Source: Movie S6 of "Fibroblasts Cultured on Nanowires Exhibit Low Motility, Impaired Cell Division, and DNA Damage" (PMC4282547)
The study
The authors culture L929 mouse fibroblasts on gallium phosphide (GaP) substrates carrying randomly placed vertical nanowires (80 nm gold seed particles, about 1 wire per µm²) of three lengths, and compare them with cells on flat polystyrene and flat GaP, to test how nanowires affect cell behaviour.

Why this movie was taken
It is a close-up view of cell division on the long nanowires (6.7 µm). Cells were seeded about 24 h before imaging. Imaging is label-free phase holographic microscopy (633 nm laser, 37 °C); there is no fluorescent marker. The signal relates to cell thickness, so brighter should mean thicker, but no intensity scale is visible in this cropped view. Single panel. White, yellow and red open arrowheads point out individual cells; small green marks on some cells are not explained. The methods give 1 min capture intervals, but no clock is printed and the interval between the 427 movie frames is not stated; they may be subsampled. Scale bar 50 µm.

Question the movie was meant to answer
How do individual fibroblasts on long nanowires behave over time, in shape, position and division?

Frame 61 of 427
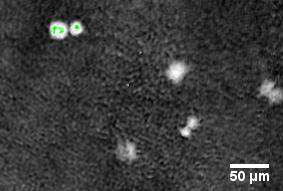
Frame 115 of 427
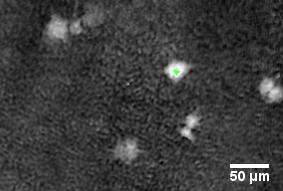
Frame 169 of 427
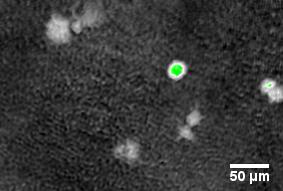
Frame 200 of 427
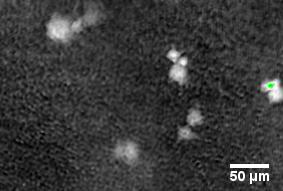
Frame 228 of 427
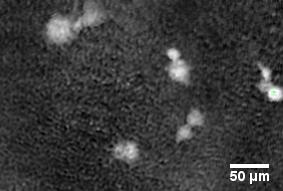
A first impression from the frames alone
One cell attempts a three-way cleavage, re-fuses its lobes, then attempts another about 18 h later. Frames show the cell making at least three lobes near frame 66, becoming one ragged cell by frame 88, rounding again by frame 373 and becoming three-lobed by frame 384, with partial merging by frame 404. Established knowledge: failed cytokinesis leaves extra nuclei and centrosomes, which favour multipolar spindles. Inference: one lineage shows both the failure and its consequence, and the failed division did not stop the cell cycle. The arrowhead suggests the authors noticed the cell; the repeat within one lineage is the less obvious part.

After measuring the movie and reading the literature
Cell fails three-way split, later divides in four
A mouse fibroblast sitting on long nanowires tried to split into three, collapsed back into one large outline, and about 18 hours later split again into about four parts, which is what the source paper already describes and pictures.

This finding is already in the source paper, and its causal part is untested: no nucleus, spindle, centrosome or membrane is labelled.

Fibroblasts normally round up, pinch in two and spread again. The white-arrow cell on long nanowires rounds, throws out three deep lobes at frames 66-69, and draws them back into one ragged outline by 84-92. Integrated brightness, a rough and clipped stand-in for volume, does not drop (about 45k lobed, 48-50k after). The cell enlarges in place to about 99k, then rounds at 366-376 as a single body. That joint rounding is the best evidence that the lobes had not become independent cells. The growth itself proves little, because a neighbouring window doubled too.

The second cleavage is larger. After a furrow at 378-381, about four lobes appear by 382-384, not three. They spread into a touching group still lobed at frame 427, so this is a multi-way cleavage and not a second re-fusion. The gap is 18.4 h by the Fig. 4b clock.

How general is it? S5 is the wider field holding the same cell, so it is no independent replicate. One other cell there lobes, rejoins, grows and lobes again about 17.6 h later, making two cells in one field. Two further S5 sites that I followed did not repeat it. That second cell's first rejoining conserves signal; its second ends about 10% below its starting value, within scatter, with a faint patch alongside, so a double failure is only suggested. Three divisions in one polystyrene view were two-way, too few to claim absence in controls. S3 and S4 were not examined.

The likeliest reading is regressed cytokinesis followed by growth and a multi-way division. The reader's inference that the failure caused the multipolarity is not supported: the first attempt was already three-way, so the abnormality may predate the movie. Touching daughters remain a minor rival.

The paper makes this cell its example: the Fig. 4b legend gives the three-way attempt, the abort, one large cell and the later four-way division, and the text gives 984 min between them. It reports 16% multinuclear cells on long wires (Fig. 5f) and a cell with nine nuclei (Fig. S4). The nearest independent work, on chrysotile fibres, records regression, multipolar division and renewed fusion; heat-stress work links failed cytokinesis to later multipolar division. Little is left as new.

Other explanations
1. Separate daughters touch or overlap after frame 88 and look like one cell (about 15%). For: poor resolution, no membrane label, and another S5 group does look like touching cells. Against: the mass rounds as ONE body at 366-376.
2. Blebbing with a bipolar spindle (about 10%, mainly first event; overlaps with the main reading, since abort could still follow). For: lobes are distinct for only about 15-20 min. Against: large lobes with deep gaps after rounding.
3. Phase-unwrapping or saturation artefact (under 3%). Against: lobes move coherently over many frames; the error seen is a black disc.
4. Fusion with a neighbour (under 5%). Against: the yellow-arrow neighbour stays distinguishable throughout.

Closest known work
PMC4282547 (source; passages, Figs 4 and 5, supplement opened): the same cell and events; only the count (four, not three) differs from the reader.
PMC4891019 (chrysotile, passages opened), the nearest independent work: cytokinesis regression gives multinucleated cells that re-enter the cycle, divide multipolarly into 2-4 daughters and often fuse back, one example being four daughters that fused into one multinucleated cell. Differs: loose fibres rather than wires, human cells.
PMC6721694 (heat stress, passages opened): cells followed from cytokinesis failure into the next division, more often multipolar than bipolar. Differs: stimulus, human cancer lines.
PMC5355243 and PMC3208627: abstracts only, not opened.
Left as new: at most the second S5 cell that seems to fail twice on wires.

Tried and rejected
Automatic lobe counts from the green pixels in S1, S2 and S5: rejected, because thickness ceilings differ (5.25, about 10.7, 11.1 um) and touching neighbours count as lobes; one S1 candidate was two adjacent cells each dividing in two. S5 cell at (170,170): two bodies, only one rounded later, so not a repeat. S5 cluster at (315,235): crowded touching cells. Signal doubling as evidence for one whole-cell cycle: rejected. First S5 measurement with small boxes clipped the grown cell, so it was rerun with a larger window and the neighbour separated; the white-cell column of that rerun before frame 350 is unreliable because the separation from the neighbour jumps.

